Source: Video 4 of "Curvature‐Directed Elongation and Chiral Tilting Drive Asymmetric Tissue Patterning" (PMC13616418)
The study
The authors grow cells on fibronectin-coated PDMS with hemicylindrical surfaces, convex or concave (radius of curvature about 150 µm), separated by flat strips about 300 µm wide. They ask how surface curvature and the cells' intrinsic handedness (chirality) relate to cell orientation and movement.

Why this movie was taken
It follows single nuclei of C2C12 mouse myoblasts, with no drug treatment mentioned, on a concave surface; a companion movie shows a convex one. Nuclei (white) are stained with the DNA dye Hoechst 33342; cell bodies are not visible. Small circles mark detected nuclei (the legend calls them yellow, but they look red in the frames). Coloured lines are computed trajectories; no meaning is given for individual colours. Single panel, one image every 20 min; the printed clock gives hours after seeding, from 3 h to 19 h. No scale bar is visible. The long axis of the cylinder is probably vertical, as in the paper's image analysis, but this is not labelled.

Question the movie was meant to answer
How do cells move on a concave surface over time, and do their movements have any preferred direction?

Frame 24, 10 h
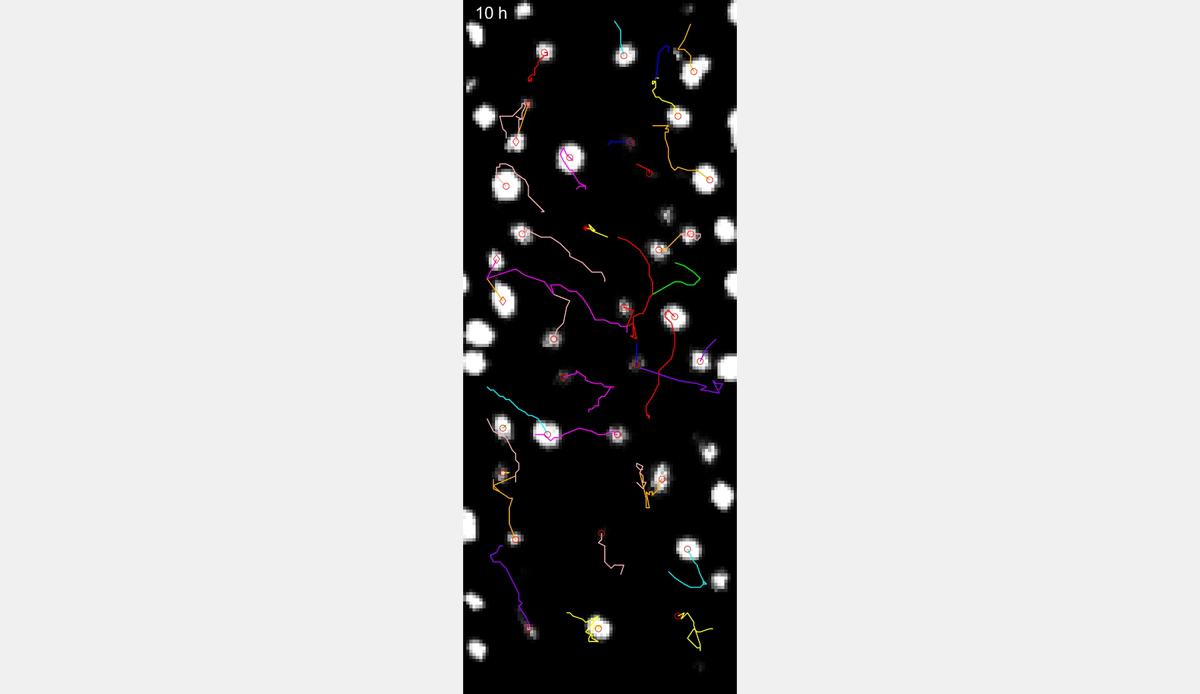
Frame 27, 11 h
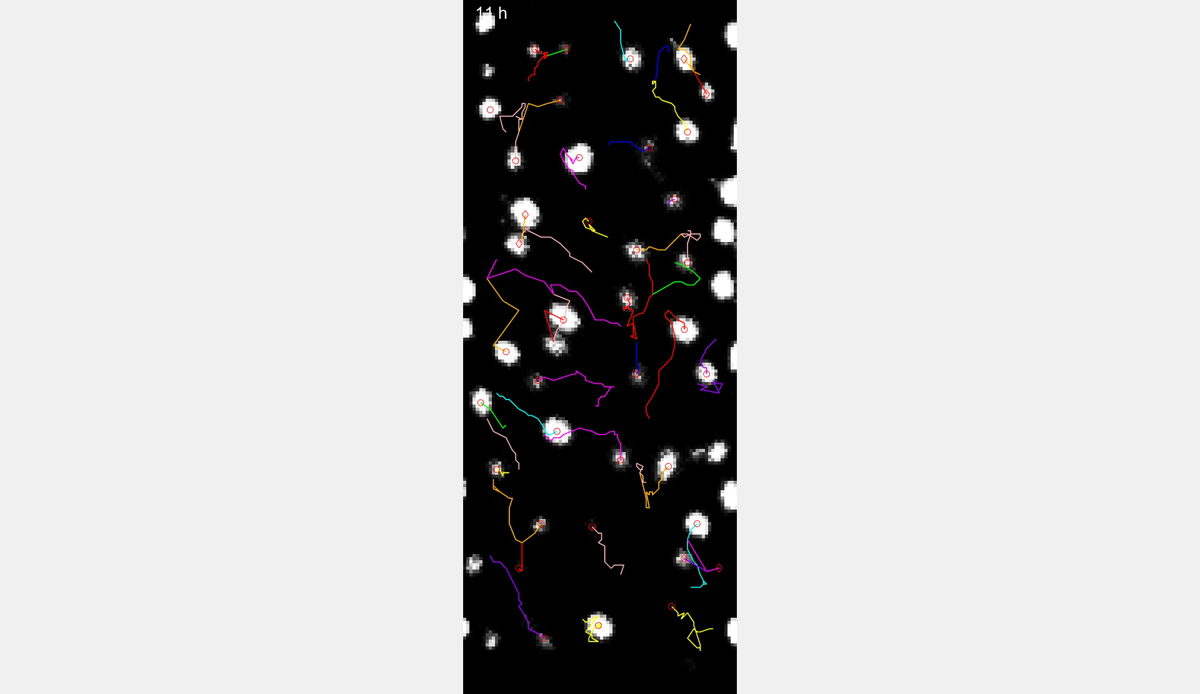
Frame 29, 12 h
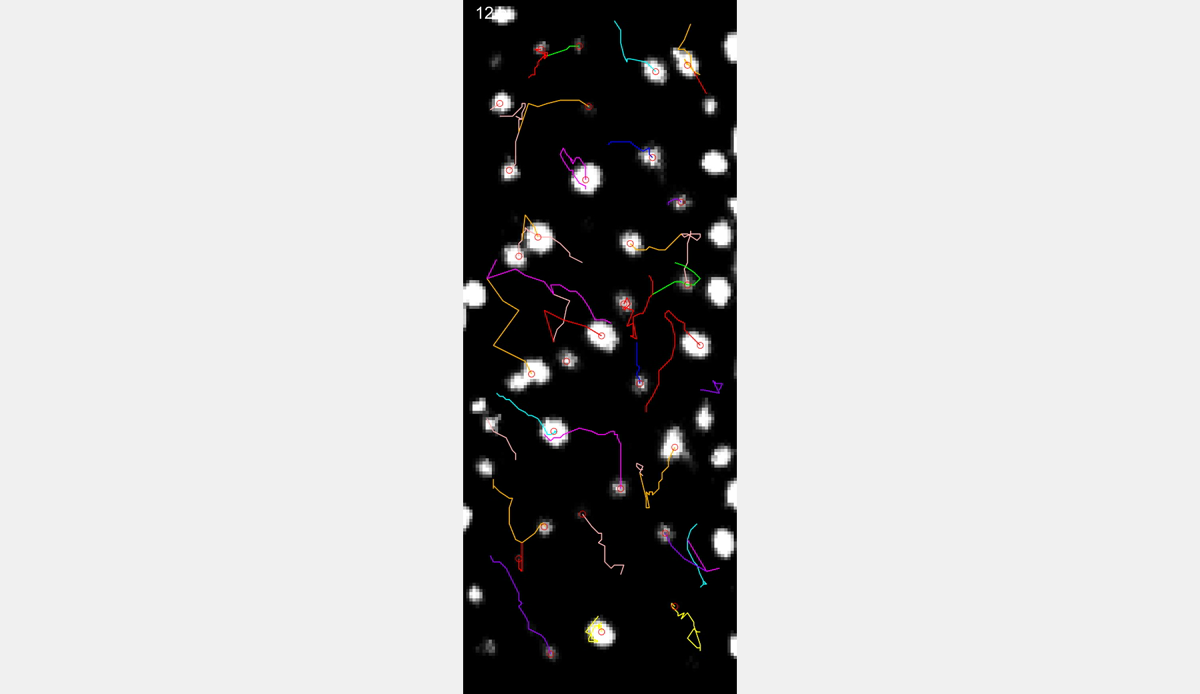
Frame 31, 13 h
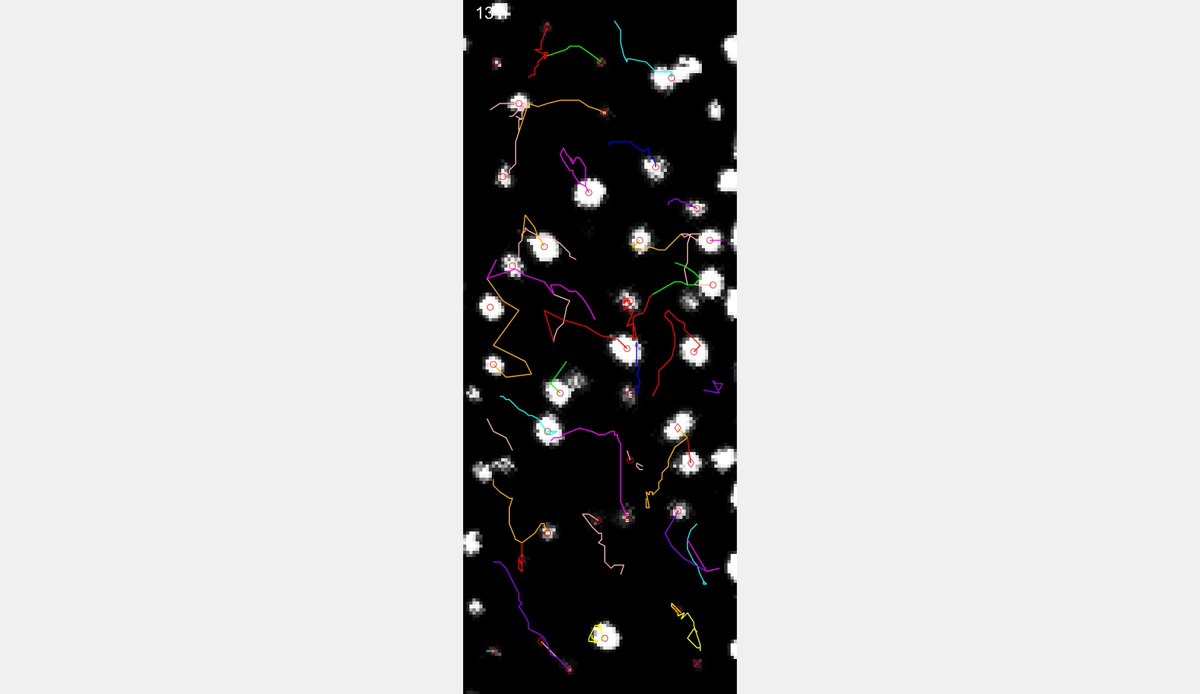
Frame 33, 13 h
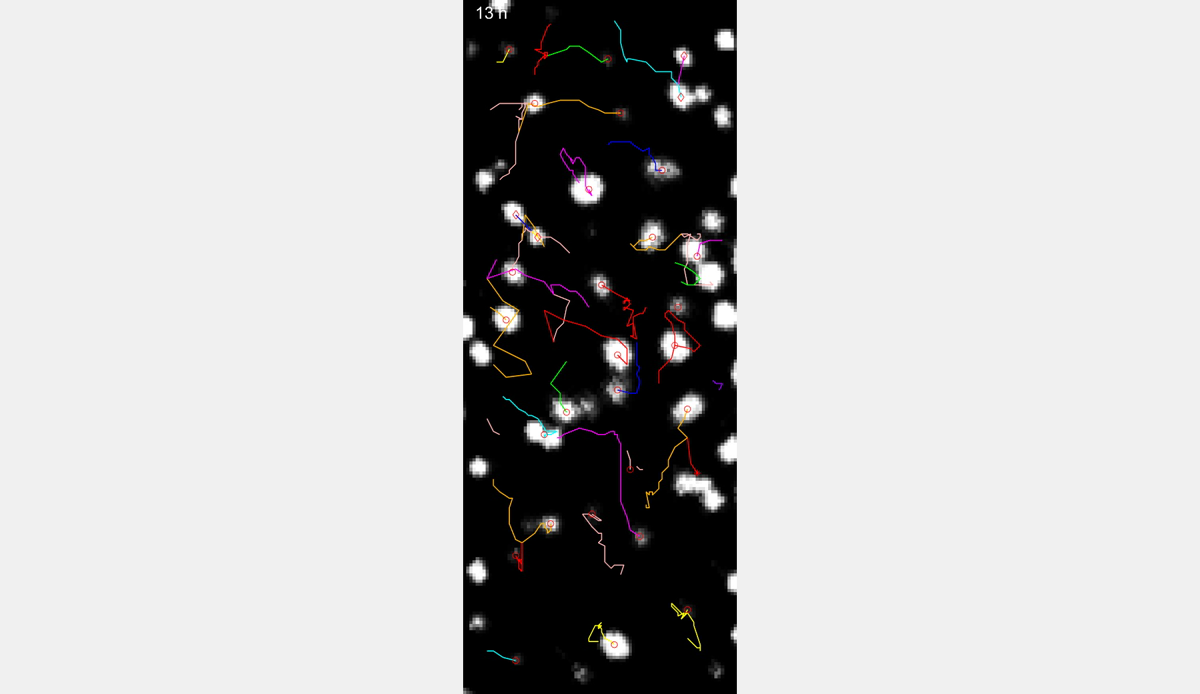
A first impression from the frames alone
Both halves come to share one migration axis, a helical rather than mirror-symmetric order. Seen: after mixed early paths, nuclei on both sides of the midline move along the same upper-left to lower-right slant as displayed, about 30° off the presumed long axis by 19 h in my earlier counts. Traffic along it runs both ways (26 against 23 of 68 clear steps at frame 49). Geometry: curvature alone treats left and right walls as mirror images, so it should give mirrored tilts or none. One slant across both walls is a helical path and needs a symmetry-breaking cue. Inference: chiral actin could skew a curvature-chosen axis while each cell picks its own front. Neighbour alignment could spread the tilt but does not by itself choose its sign. The opposite lean on the companion convex surface suggests curvature changes the axis being skewed. An axis without a lasting direction is the most unusual order here.

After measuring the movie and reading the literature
Cells in a trough share one slanted path
In one filmed trough, about two thirds of tracked muscle precursor cells on each wall moved along the same slant (26 of 40 left, 32 of 45 right), a weak tendency that matches the handedness-driven tilt the source paper already reports.

What could not be tested comes first. There is one concave nuclear movie, no fixed landmark, no rotated sample and no drug-treated movie. Cause is therefore taken from the paper, not shown here. One count is also weak: with each track counted once, 26 of 40 left-half tracks lean along the slant (p=0.08), against 32 of 45 on the right (p=0.007).

The claim matters because the two walls of a trough are mirror images. Curvature alone should give mirrored tilts or none, so one slant on both walls needs a handed cue.

I removed the drawn tracks, re-segmented the nuclei and linked them afresh. Weighted by steps, the left half moves along -47° and the right along -31° from vertical in the last 14 frames, and each half passes a track-level sign-flip test. Elongated nuclei lean the same way. Linking unrelated frames gives almost no order, and removing shared displacement leaves the axis unchanged.

The description needs trimming. Order is modest (R about 0.3), one patch leans the other way, and the left half leans from the opening frames, not from frame 22. Traffic is balanced late, but 69% of steps ran down-right at 11-15 h. That shift is larger in fast nuclei than in slow ones, so uniform stage drift is less likely, but this is not settled. Cells keep their heading for two to three hours, so the lack of direction belongs to the population, not to each cell.

The sign repeats in the only other concave movie, in both halves, and is opposite in both convex movies, where the bias is stronger: 47 of 55 left and 50 of 58 right tracks.

The paper already reports this tilt: -34° on concave and +21° on convex surfaces. Latrunculin A and oppositely handed cells reverse it, and the mean migration direction from this tracking is negative later in culture. Isolated cells show it at six hours, and it holds across seeding densities. Its model is the reader's inference almost exactly: curvature sets an axis and chirality skews it. A single helix around a tube was known in endothelium.

I did not find the separate halves or the traffic balance in the text. The first follows from the paper's result; the second is expected of elongated cells, as neural progenitors show. The observation is partly right, the explanation is the paper's own, and the actin step is untested.

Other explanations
1. Tracking or overlay artefact. For: drawn lines contain jumps at crossings. Against: independent segmentation, spurious-link null and unambiguous steps. About 3%.
2. Stage drift. For: 69% down-right at 11-15 h. Against: axis unchanged by median removal; in frames 25-37 the slowest third of nuclei moved down 1.5 px per frame and the fastest third 6.3, so the shift is not uniform, though sorting by speed biases this and no fixed landmark exists. About 3% for the axis; open for the 11-15 h bias.
3. Chance domain or neighbour alignment with random sign. For: patchiness, the left count of 26 of 40, and short-range axial correlation (0.20-0.23 within 80 px, 0.07 beyond 140 px). Against: same sign in V2, opposite on convex, the paper's replicates and isolated cells. About 8% as the sole cause in this movie.
4. Rotated crop. Against: images were aligned to the axis (stated for alignment images) and ridge edges are vertical in V1 and V2; no edge is visible in this movie. About 2%.
5. Mirror-symmetric geometry alone predicts opposite or no tilts in the halves; not seen.

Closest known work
Nearest: PMC13616418 (source, opened): same cells, movie, tilt, sign and mechanism. Left over as new: only the half-by-half split and the two-way count.
PMC10881055 (opened in passages): endothelial tubes align in one right-handed helix along the lumen, set by cell chirality and reversed by PKC activation; alignment, not tracked migration.
PMC8505749 (opened in passages): airway smooth muscle lies perpendicular to the axis on concave and angled on convex surfaces, kept while moving.
PMC10999733 (opened in passages): left-handed actin helices in pre-osteoblast tissue on negative Gaussian curvature.
PMC11923915 (opened in passages): neural progenitors travel back and forth without head or tail; flat, not chiral.
PMC10019763 (opened in passages): confluent C2C12 form an active nematic.
PMC13378480 (search abstract only, not opened): spontaneous helical alignment of smooth muscle cells.

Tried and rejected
Onset near frame 22: rejected. Mirror tilt: not seen. Tracker artefact: rejected by spurious-link null. Uniform stage drift as the 11-15 h bias: made less likely but not settled. Local streaming: within 40 px polar correlation -0.05 against axial 0.23. Equal-weight track counts weaken the left half (p=0.08). Structure tensor validated on -30° stripes, recovered -29.9°. Cannot be run here: stage rotation, replicate concave nuclear movies, drug treatments.

